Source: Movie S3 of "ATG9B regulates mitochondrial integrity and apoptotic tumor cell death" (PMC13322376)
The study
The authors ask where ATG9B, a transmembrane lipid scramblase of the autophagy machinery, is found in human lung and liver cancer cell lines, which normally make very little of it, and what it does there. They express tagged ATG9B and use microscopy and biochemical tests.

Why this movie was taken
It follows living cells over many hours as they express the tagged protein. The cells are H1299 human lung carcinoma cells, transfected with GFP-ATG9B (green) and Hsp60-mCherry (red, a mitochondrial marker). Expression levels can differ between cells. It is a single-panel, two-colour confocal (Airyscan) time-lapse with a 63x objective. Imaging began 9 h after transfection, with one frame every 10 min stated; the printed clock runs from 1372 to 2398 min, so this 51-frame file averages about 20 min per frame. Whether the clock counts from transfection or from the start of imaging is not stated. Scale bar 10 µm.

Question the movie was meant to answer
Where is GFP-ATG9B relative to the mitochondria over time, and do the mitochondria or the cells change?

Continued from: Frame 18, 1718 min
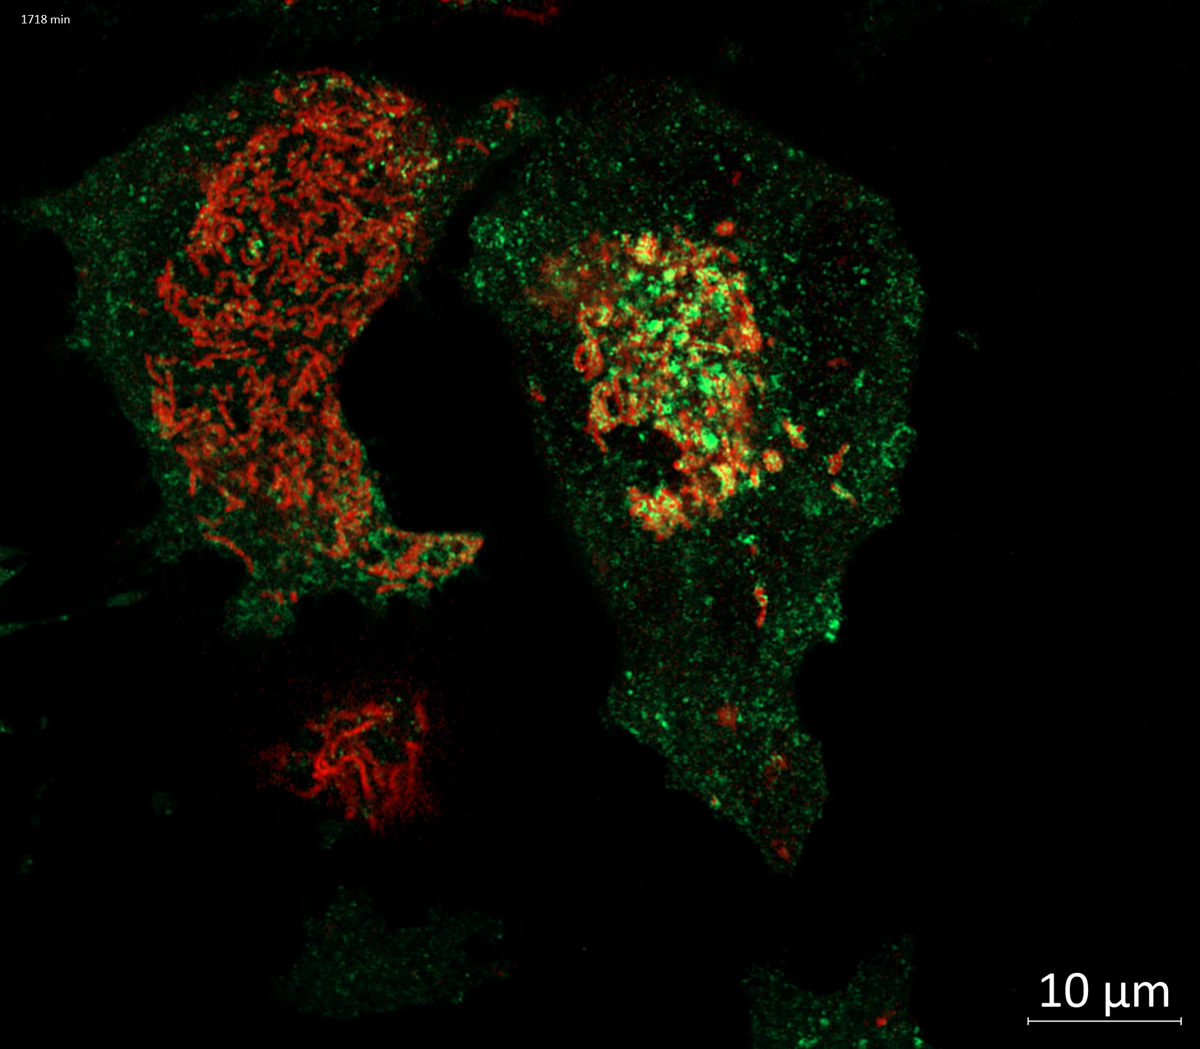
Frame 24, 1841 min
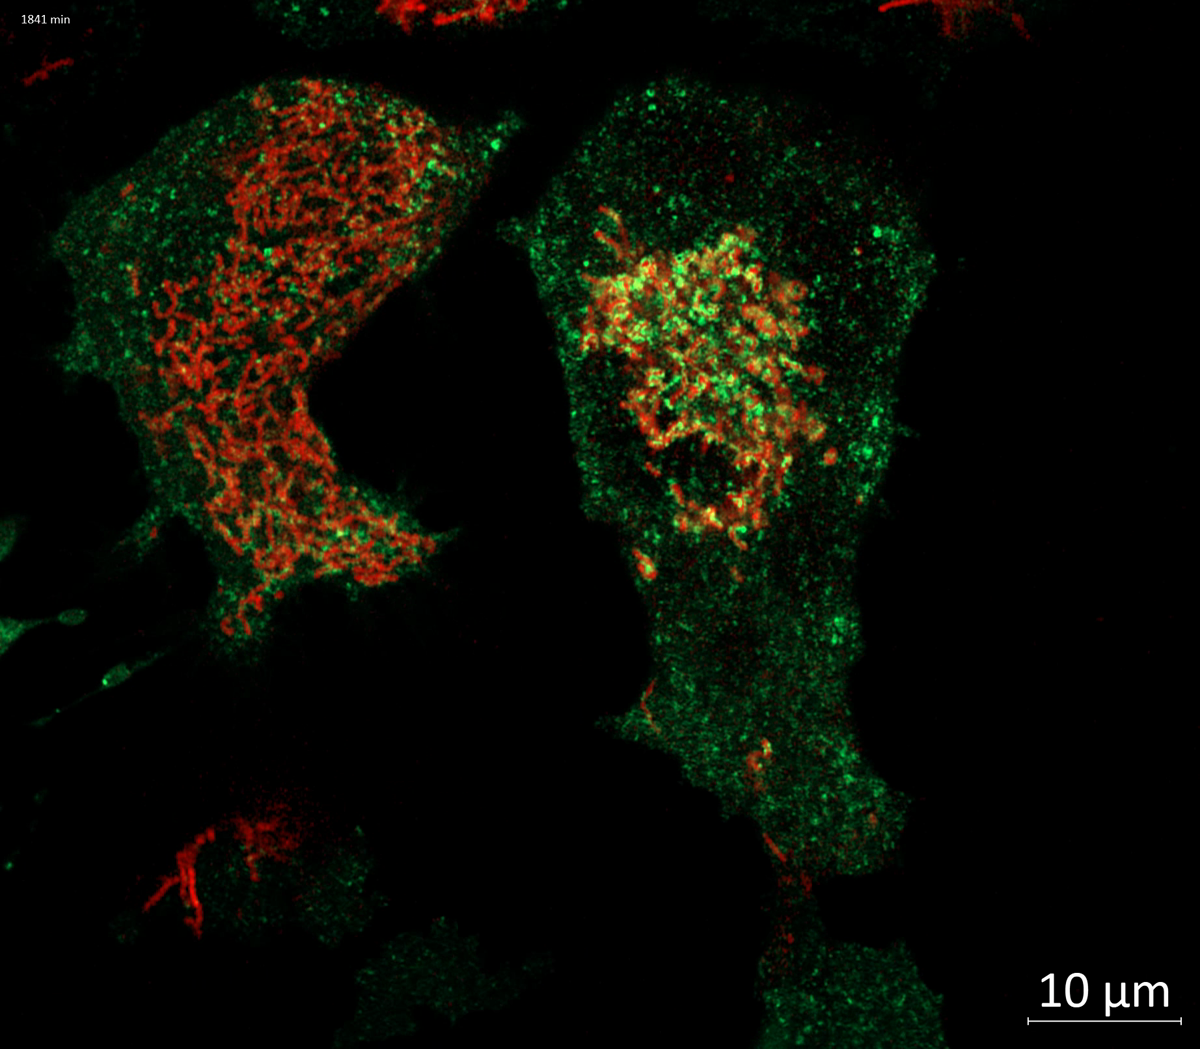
The broad cell keeps its mitochondria and GFP-ATG9B in one shared cluster of nearly constant size for another two hours. The large ATG9B patches give way to small spots and outlines closely interleaved with short, bent mitochondria, and fine overlap edges up, so ATG9B shifts between patches and contour-following without leaving the mitochondria. That favours reversible, close contact over a fixed coat. By 1841 min the cluster's frayed margin sends out a few tubules, and mitochondria more completely encircle the round gap at its lower end. This gap persists throughout, so something may occupy it, perhaps a vacuole or the underside of the nucleus.

This cell also narrows as its flank facing the neighbour draws in, while its tail lengthens toward another cell and contains a few ATG9B-poor mitochondria. It is still motile, with no visible sign of death.

The elongated cell's process shortens by about 3 µm more and broadens, packed with mitochondria and ATG9B puncta. Brighter ATG9B puncta accumulate across this cell as its spread area shrinks, through continued synthesis, crowding or both, yet its network stays tubular. The small cell's long mitochondria fade to haze at 1820 min and reappear displaced, supporting a focus change or movement over loss.

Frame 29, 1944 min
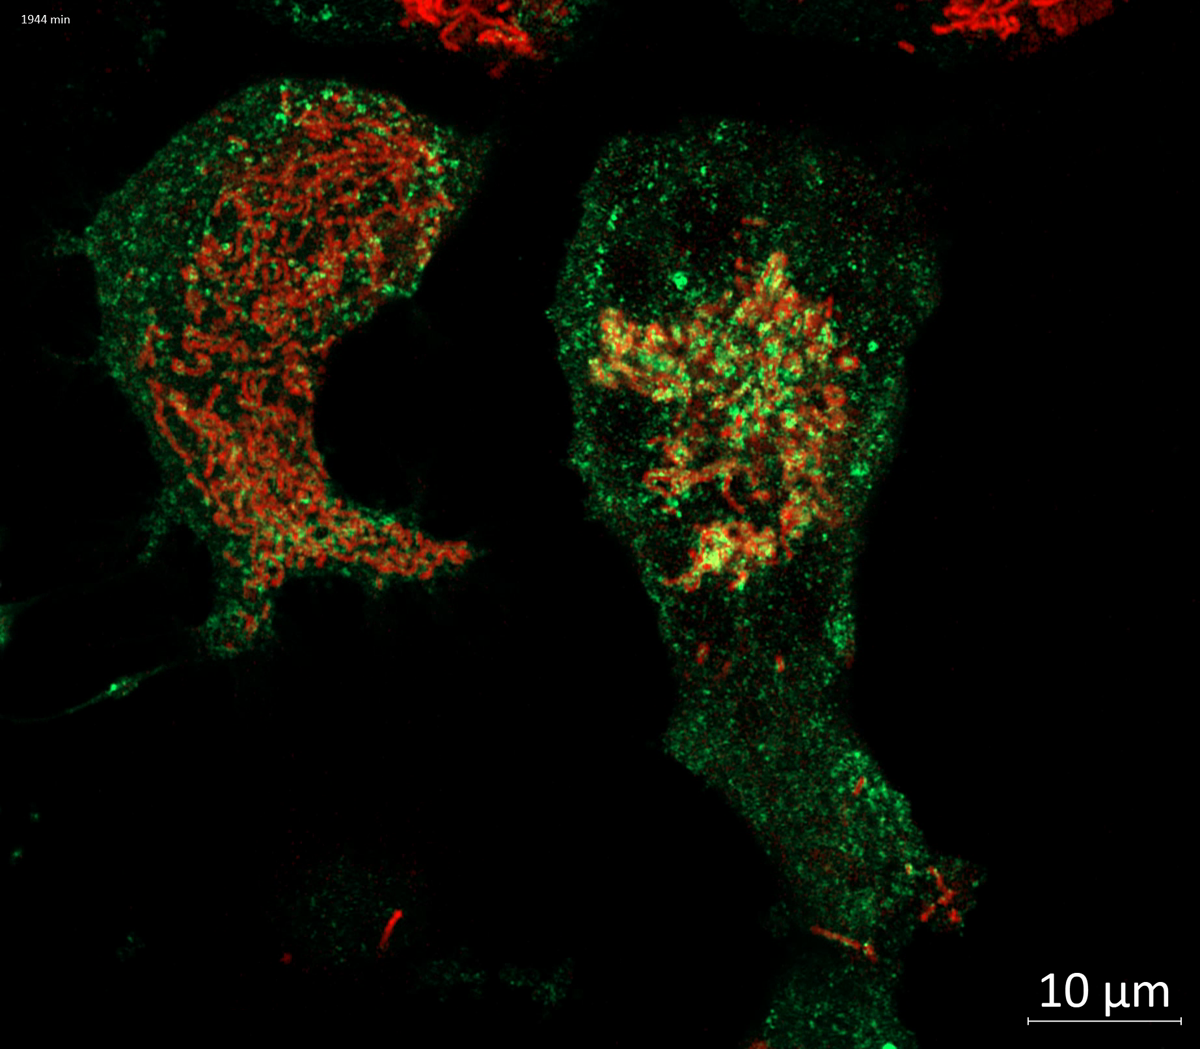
The broad cell keeps its mitochondria and GFP-ATG9B together but opens their cluster into lobes. By 1882 min an ATG9B-rich lobe has come loose beyond the lower gap, so mitochondria no longer enclose it. From 1902 min strands link the lobe along one flank while the mitochondria-poor gap still lies between, changing shape; a movable obstacle or simple separation of lobes fits better than a fixed one. ATG9B remains patchy in the centre and closely follows the outer lobes, yet a bright clump also sits apart from mitochondria. Tethering and motor-driven pulling could together move the organelles as a unit.

This cell draws in its upper edge while its tail lengthens and receives a few mitochondria, some ATG9B-poor, that reach a small side protrusion. The elongated cell's process thins and re-advances by 2–3 µm, packed with mitochondria. Its bright ATG9B puncta keep spreading, while its main network stays tubular.

The small cell's mitochondria nearly disappear, show as a dense tubular network at 1923 min, then shrink to one rod: too abrupt for loss and regrowth, so focus or cell movement is the likely explanation.

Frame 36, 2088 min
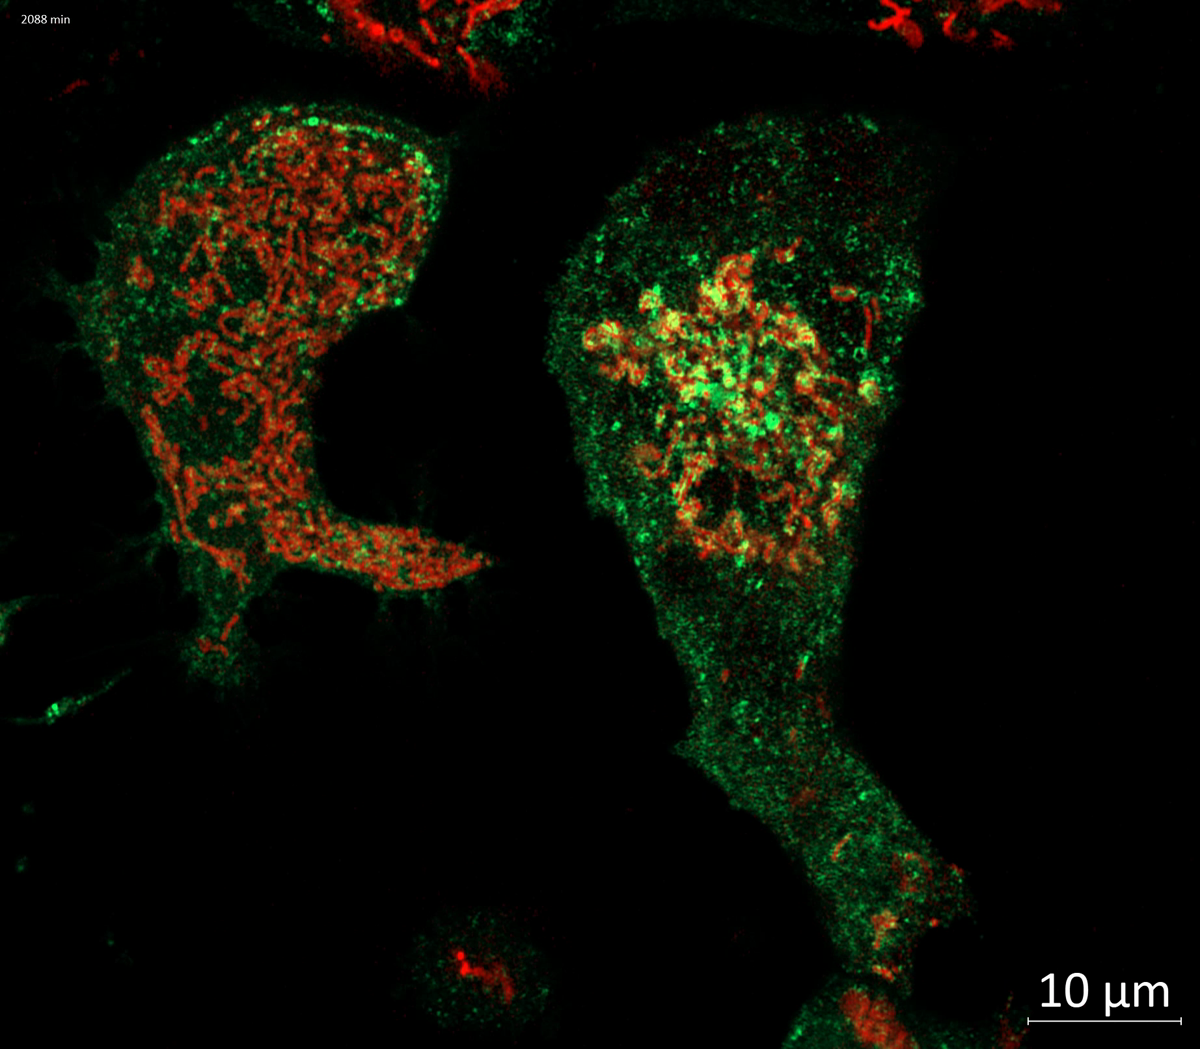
The broad cell reconnects its separated mitochondrial lobe to the main cluster. A gap still divides them at 1964 min; strands link them at 1985 min, and by 2005 min mitochondria again encircle a round gap, which then persists, so a mobile obstacle such as a vacuole remains possible. By 2088 min GFP-ATG9B patches concentrate at the cluster's centre, with curled, short mitochondria outlined by ATG9B around them. This could be the Golgi or a recycling hub at the microtubule-organising centre: GFP-ATG9B elsewhere lies mainly at the Golgi and less on endosomes [PMC10936676], but no marker here tests that.

Association remains selective: near one flank by 2088 min, an ATG9B-rich ring lies close to an almost ATG9B-free rod. Mitochondria in the tail rearrange repeatedly, and some now carry ATG9B as the tail narrows.

The elongated cell is no longer clearly the ATG9B-poor one: its average signal is now within about a fifth of the broad cell's. It draws in its upper flank, where ATG9B puncta line the margin, perhaps as crowded endosomes. Its mitochondria part around rounded gaps too, so gaps are not unique to the clustered cell. Its process thickens and stays packed, a tubule enters the lower foot, and the network remains spread and largely tubular.

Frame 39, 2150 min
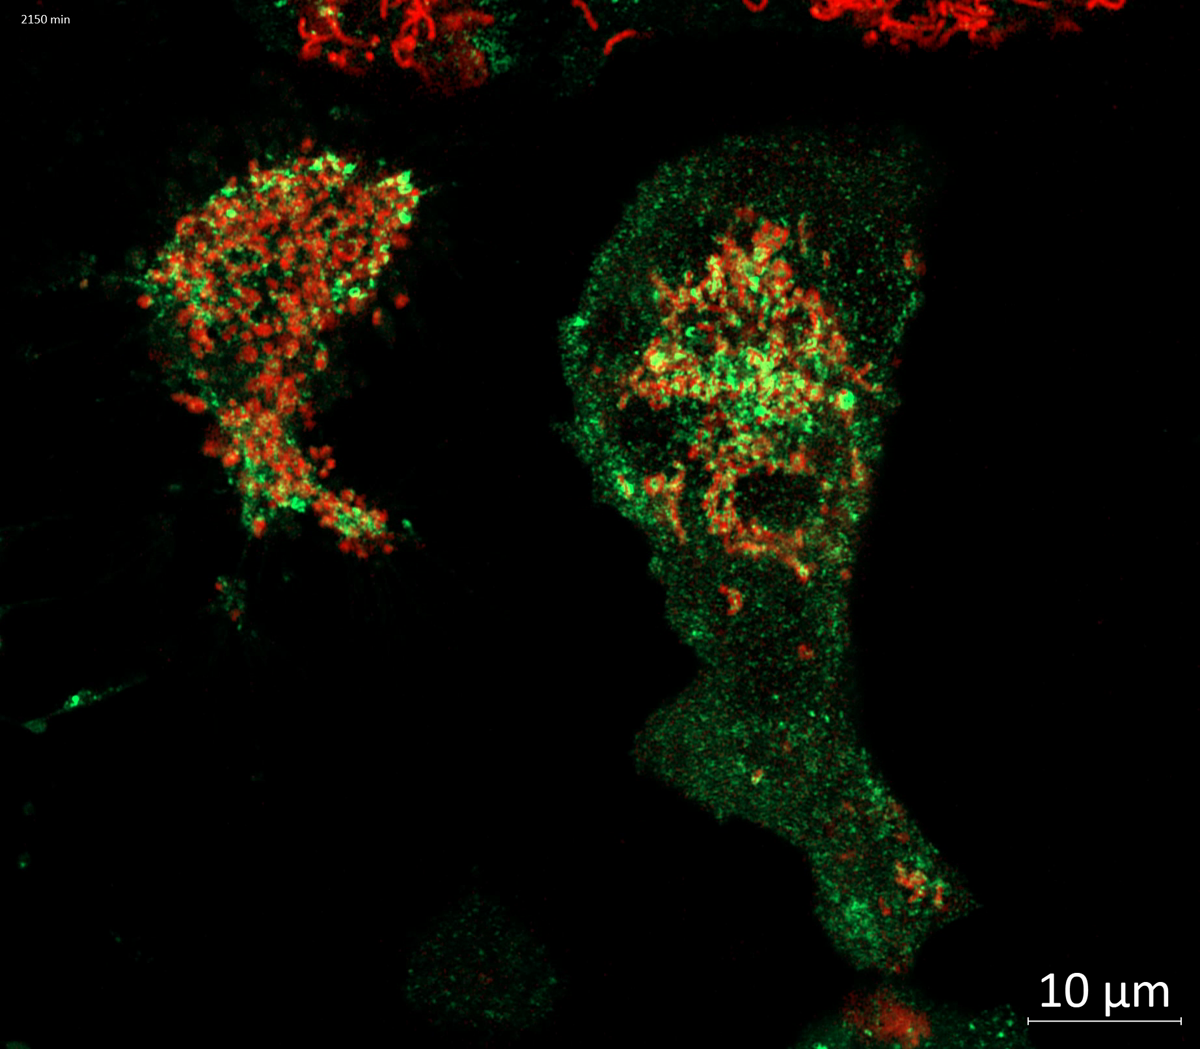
The elongated cell, whose tubular network had been the steadiest here, abruptly collapses and is probably dying. At 2109 min its mitochondria are still mostly tubular; by 2129 min nearly all have become short granules while its margin draws in, and by 2150 min they are rounded, swollen-looking globules, some protruding beyond the shrunken body. Its footprint falls by more than a third in 40 min, the process shortens, and the lower foot thins to a beaded strand, then leaves only a remnant. Faint round shapes around the cell at 2129 min could be blebs. Cell-wide fission with swelling, from calcium overload or loss of membrane potential, fits this speed; mitotic rounding fits less well because the cell keeps its bent shape.

GFP-ATG9B becomes bright clumps between the globules and at the margin, but its total signal does not rise, so shrinkage could concentrate it. Fine overlap with mitochondria did not build up beforehand. This cell therefore collapses without mitochondrial clustering or growing ATG9B contact, although its ATG9B signal had been rising for hours. Phototoxicity remains possible.

The ATG9B-rich broad cell survives: its mitochondria stay clustered around a now clearer gap, and its tail spreads a new side lobe.

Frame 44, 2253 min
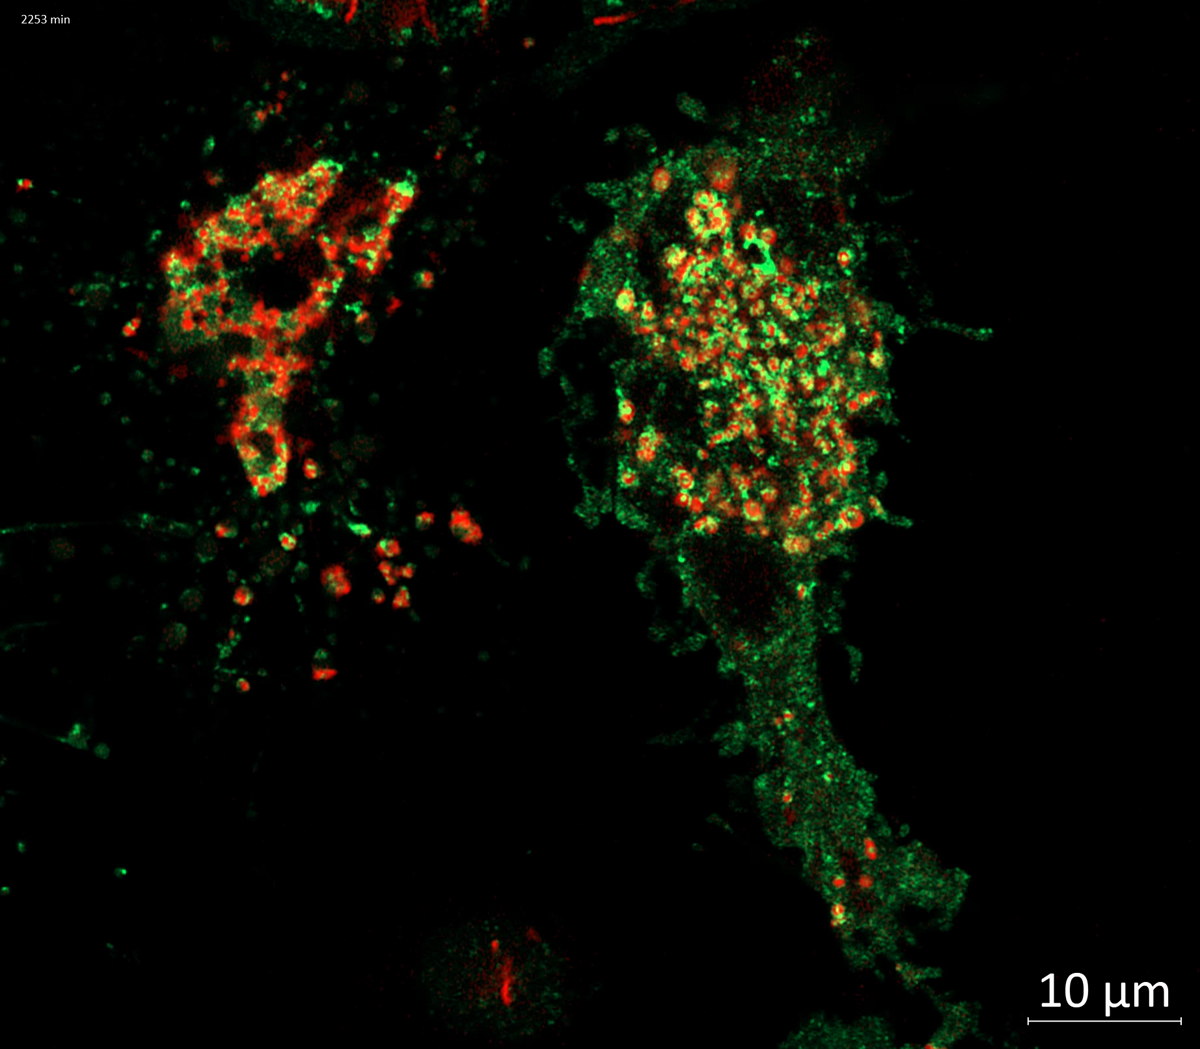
The broad cell now undergoes the same abrupt collapse as its neighbour, about two hours later, and is probably dying. At 2191 min it still sends long tubules out from the cluster and into its tail. Over the next 40 min these mostly shorten, then between 2233 and 2253 min nearly all the mitochondria become rounded, swollen-looking globules, while the margin frays into blebs and strands. GFP-ATG9B rims many globules, including those outside the cluster, so crowding alone explains this poorly. It may be retained on, or recruited to, damaged mitochondria, though engulfment by autophagic membranes is not shown.

Here clustering and close ATG9B contact preceded collapse by many hours, unlike in the elongated cell, so neither reliably times death. That cell breaks into scattered bodies, some holding mitochondria; its remnant, around a probable nuclear void, barely moves after 2212 min, which supports death. Adjacent cells with tubular mitochondria argue against uniform light damage, but not differing sensitivity.

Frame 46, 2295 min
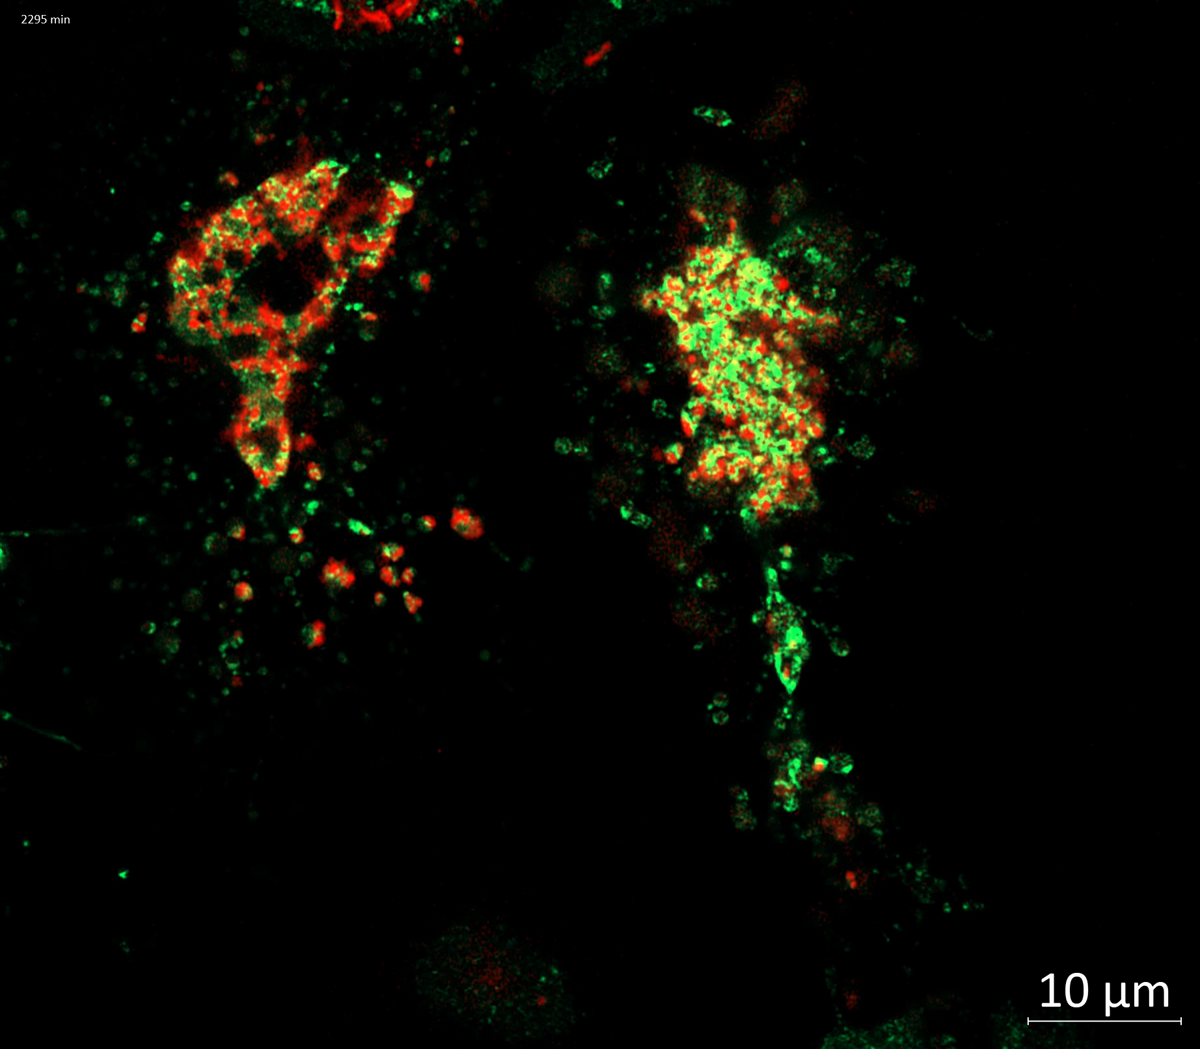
The broad cell has now fallen apart, strengthening the reading that its collapse was death. Most of its contraction occurs within 20 min: by 2274 min the body shrinks from roughly 17 to 11 µm across, its margin is replaced by separate rounded bodies, and the wide tail narrows to a bright strand. By 2295 min that strand is beaded and largely parted from the body, with fragments beyond it. Shrinkage with budding fits apoptosis, in which caspase-cleaved ROCK1 drives forceful contraction and blebbing [PMC8087448], but no caspase or membrane-integrity marker tests this.

The swollen mitochondria are forced into one compact mass, with GFP-ATG9B brightening between and around them. Lost cytoplasmic volume could concentrate both, so this tighter overlap is weaker evidence for recruitment than the earlier rims. Some released bodies carry ATG9B puncta, whereas others hold mainly diffuse Hsp60-mCherry, probably leaked or unimported reporter.

The elongated cell's remnant hardly changes, consistent with a dead cell, while the cell beyond it still keeps elongated mitochondria.

